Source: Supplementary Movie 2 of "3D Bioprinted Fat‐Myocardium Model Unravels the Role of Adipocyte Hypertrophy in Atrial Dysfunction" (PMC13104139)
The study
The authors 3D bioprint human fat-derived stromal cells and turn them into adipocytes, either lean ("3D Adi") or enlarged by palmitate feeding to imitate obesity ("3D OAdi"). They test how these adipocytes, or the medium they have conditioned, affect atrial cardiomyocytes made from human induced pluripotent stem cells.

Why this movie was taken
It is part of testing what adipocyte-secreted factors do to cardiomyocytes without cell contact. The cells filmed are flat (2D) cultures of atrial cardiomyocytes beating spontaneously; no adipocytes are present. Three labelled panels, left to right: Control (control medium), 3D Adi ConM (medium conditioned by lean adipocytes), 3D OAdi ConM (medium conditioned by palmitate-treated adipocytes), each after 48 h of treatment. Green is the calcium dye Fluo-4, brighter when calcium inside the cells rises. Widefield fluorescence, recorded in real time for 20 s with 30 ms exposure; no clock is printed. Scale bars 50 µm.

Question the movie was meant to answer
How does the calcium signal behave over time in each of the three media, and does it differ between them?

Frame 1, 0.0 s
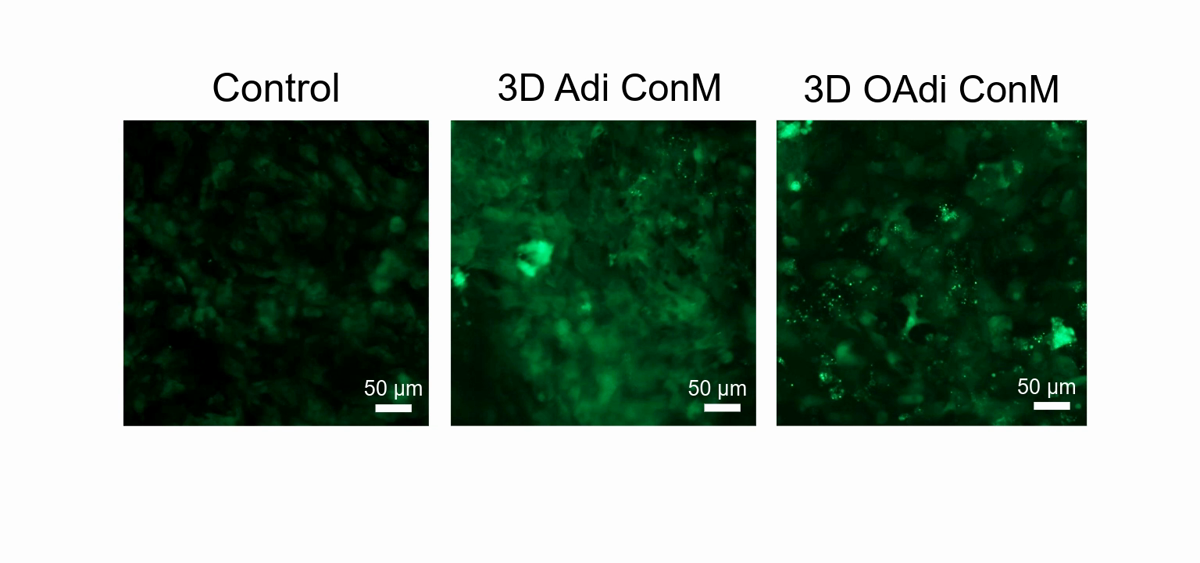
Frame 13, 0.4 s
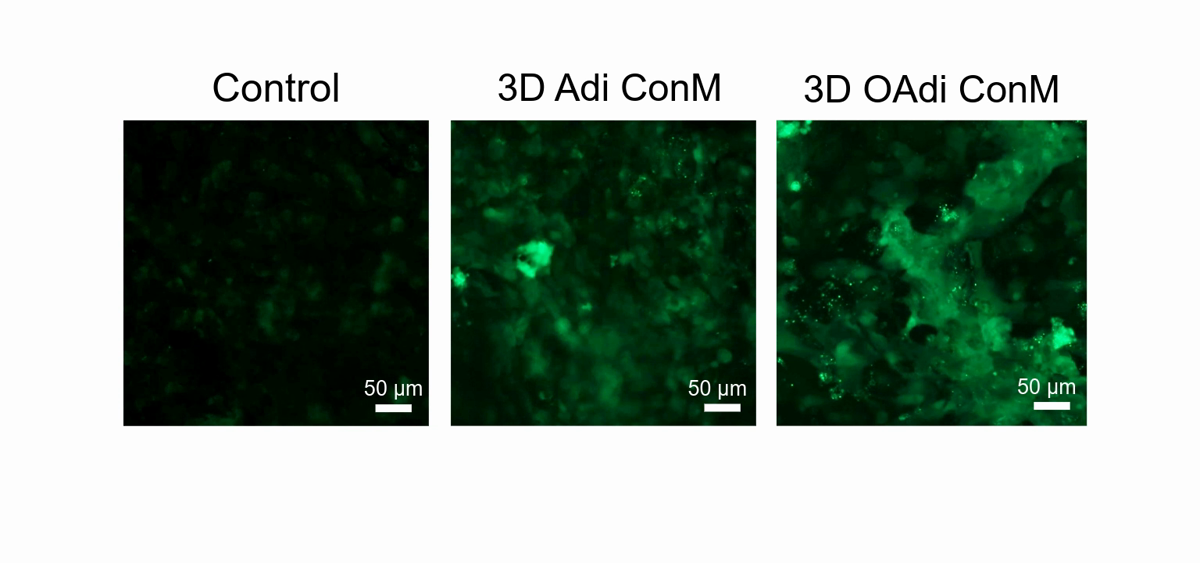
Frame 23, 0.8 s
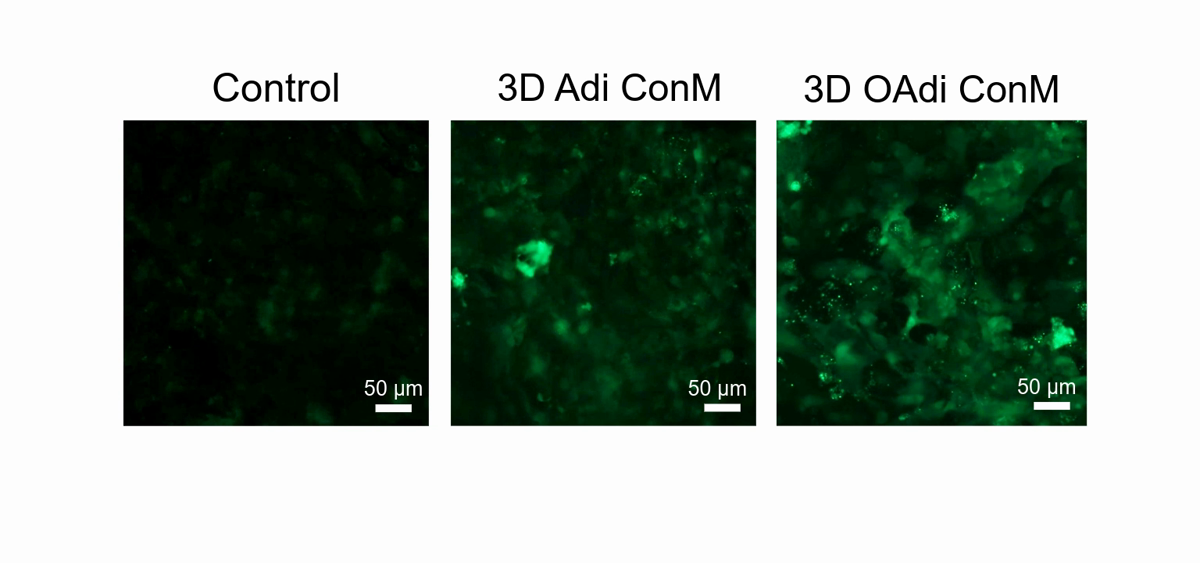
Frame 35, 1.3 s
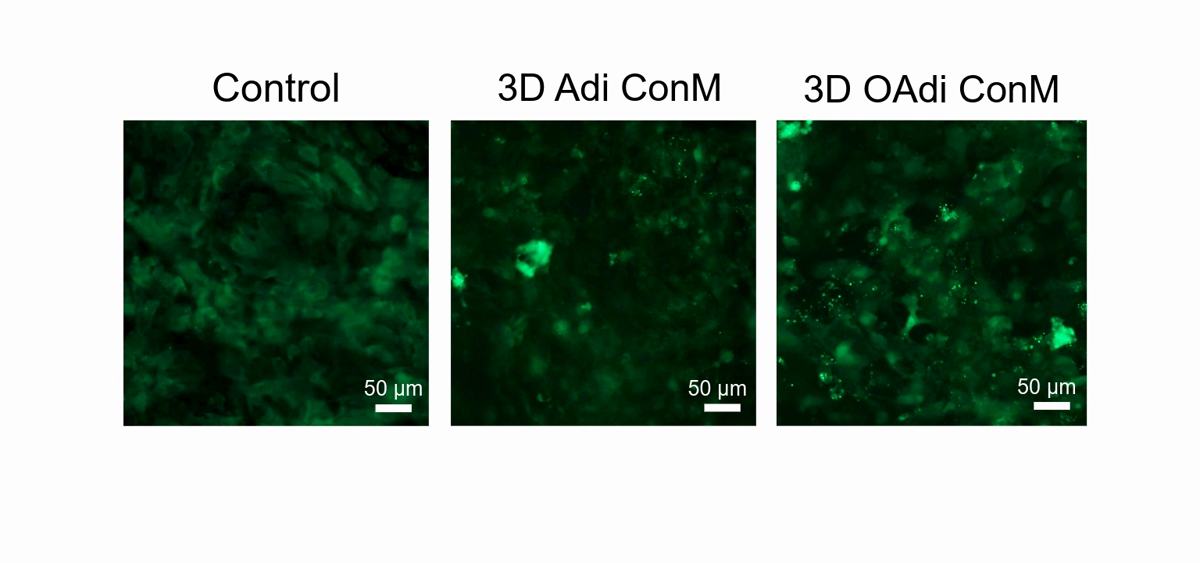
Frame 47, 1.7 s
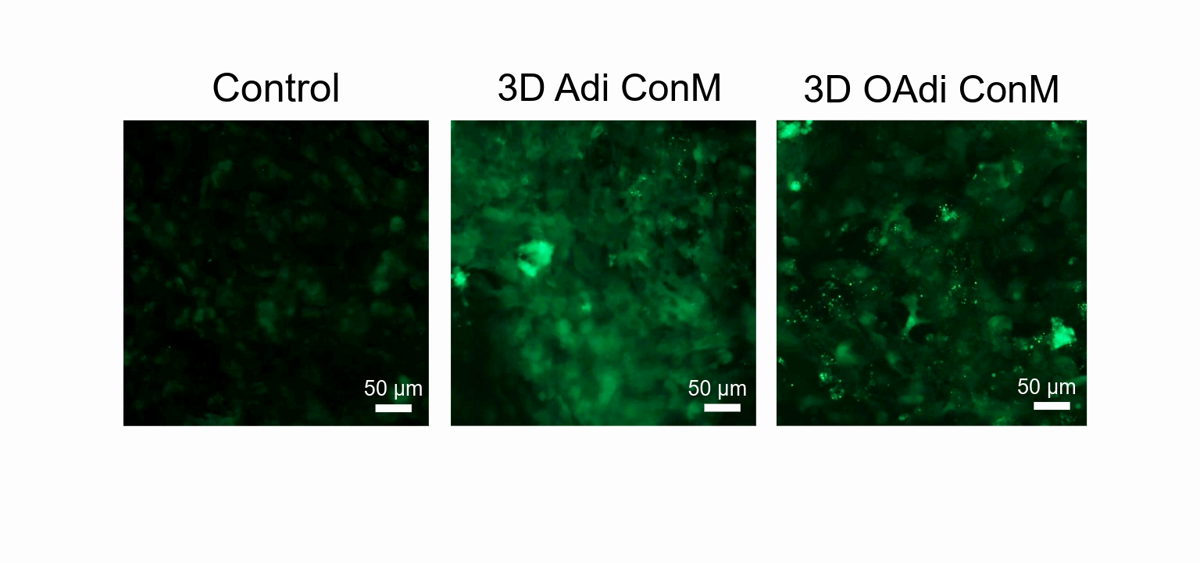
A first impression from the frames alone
Cardiomyocytes in obese-adipocyte medium beat regularly but about a fifth more slowly, with longer calcium transients. The kymograph and frames show ten regular beats about 2.0 s apart in the obese-medium band, against about 1.6 s in control and 1.7 s in lean medium. The half-height duration is about 0.62 s, against 0.43 and 0.46 s. Lean medium stays close to control, so the difference goes with the palmitate-treated source and not with adipocyte medium as such. No sheet skips a beat or fires early, so within 20 s this is a slower, longer cycle and not an arrhythmia. Carried-over palmitate, secreted factors, or sparser or differently matured cells could each produce it. One field per medium cannot establish a treatment effect.

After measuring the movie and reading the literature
Slower beats in one dish, not shown elsewhere
In the one filmed field per medium, heart cells in medium from enlarged fat cells beat about a fifth more slowly with longer calcium signals, but the paper's repeated measurements find no change in beat rate or signal length, so the difference more likely belongs to this dish than to the medium.

What cannot be shown. One field per medium, with no recording before treatment, cannot attribute anything to the medium. The tests that could are not in this movie, and the paper's own replicates went against a change in rate or duration with conditioned medium.

What is seen. All three fields beat regularly. Control beats every 1.60 s, lean every 1.70 s, obese every 2.04 s; 9 of 9 obese intervals are longer than every other interval, and 94 of 94 active obese blocks share the slow rhythm. Transients are wider: 0.56-0.59 s at half height against 0.43-0.49 s, and 1.03-1.17 s against about 0.8 s at a tenth of the peak.

What survives correction. A slower cell normally has a longer transient. Corrected for rate, half-height width in obese medium overlaps control (0.438, interval 0.392-0.483, against 0.414), and the raw value shrinks during the recording. The late tail stays about 24% longer over 9 beats. Part of the block-level excess comes from dim blocks, and only 44% of obese blocks exceed lean's 90th percentile. Sampling every 0.11 s with about a quarter of steps held limits all of this.

What it means. In the paper, frequency normalised to each culture's basal rate is, if anything, highest in obese medium, and calcium durations are alike in 9-12 recordings. I put dish or field variation at 73%, a true secreted effect at 13% and sparse tissue at 11%. The nulls are not strong: three replicates for frequency, and waveform points at 200 ms spacing in the one supplementary plot that shows them. Mechanism is untested: palmitate carry-over, adipokines and batch cannot be told apart. Viability is similar in the three media.

Already shown? In part. Fig 3G has mean intervals of 14.2, 15.1 and 18.3 steps of 200 ms; the movie has 14.2, 15.2 and 18.3 of its own steps. I infer the same recordings on two clocks that differ 1.8-fold, so ratios can be quoted and absolute times cannot. Slower beating with obese adipocytes in co-culture is reported (Fig 5B), and Movie 1 has that direction.

Nearest outside work. Human adipocyte medium on ventricular-type stem-cell cardiomyocytes, where extended calcium transients had been reported earlier, and epicardial fat secretome on rat cells, with no significant change in cycle length. What is left as new is a longer late tail in one field.

What would settle it: the same wells before and after treatment at full frame rate, paced durations, and a palmitate-only arm.

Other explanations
1. Real slowing or late-decay lengthening by secreted factors in obese medium: about 13%. For: all 9 of 9 obese intervals exceed every other interval; the corrected tail is longer; co-culture has the same direction. Against: 1 field; frequency and CaTD nulls in the paper.
2. Sparser or less well responding tissue in this field (lower confluency in ConM, p=0.0502): about 11%. For: 94 of 216 blocks respond, against 175 and 154 of 201; dim blocks have the widest transients. Against: bright blocks still show a corrected 10% width of 0.808 against 0.622 and 0.669; viability after 48 h is about 91-94% in all three media (n=3, read from Fig S5), so gross cell death is not the cause.
3. Time-base or panel-editing artefact: about 3%. For: movie and Fig 3G clocks differ 1.8-fold; many held frames. Against: held frames mostly coincide across panels and the three period ratios agree with Fig 3G. Separate rescaling of panels before both is not excluded.
Carried-over palmitate or differentiation batch are sub-causes, untested here; the paper used palmitate-only arms for viability (Fig S5) but I found none in its beating figures.

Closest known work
PMC13104139 (source, opened): same ranking of intervals plotted in Fig 3G; no group change in ConM frequency or CaTD; slower OAdi co-culture. Left as new: only the longer late decay tail in one field.
Nearest other paper opened, PMC11592320: human adipocyte-conditioned medium on ventricular-type hiPSC cardiomyocytes, with calcium duration measured at 1 Hz pacing after 1 and 7 days; its introduction cites the group's earlier finding of extended calcium transients with adipocyte medium. Same: adipocyte medium and calcium duration. Differs: no palmitate-enlarged arm in the passages read, ventricular-type, paced.
PMC9558493 (opened): human epicardial fat secretome on neonatal rat ventricular myocytes, 72 h; depolarisation and slow conduction, no significant change in spontaneous cycle length. Differs: species, chamber, tissue secretome.
PMC9369024 (abstract opening only): acute leptin on rat atrial myocytes.

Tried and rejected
Rate-corrected half-height excess: came out unresolved against control, so the claim is narrowed to the tail. Panel-specific held frames: 43, 45, 41 of 180, mostly shared, rejected as the cause. Mask choice: same periods in every mask. Dim blocks as sole cause of the tail: reduces but does not remove it. Several rhythms within a panel: none found. Gross loss of viability: not seen in Fig S5. Frame-exact match to Fig 3G: not proven. Recovering the paper's CaTD50 from the movie: not possible at this sampling. Searches on rate, palmitate and beige adipocytes gave no closer paper.

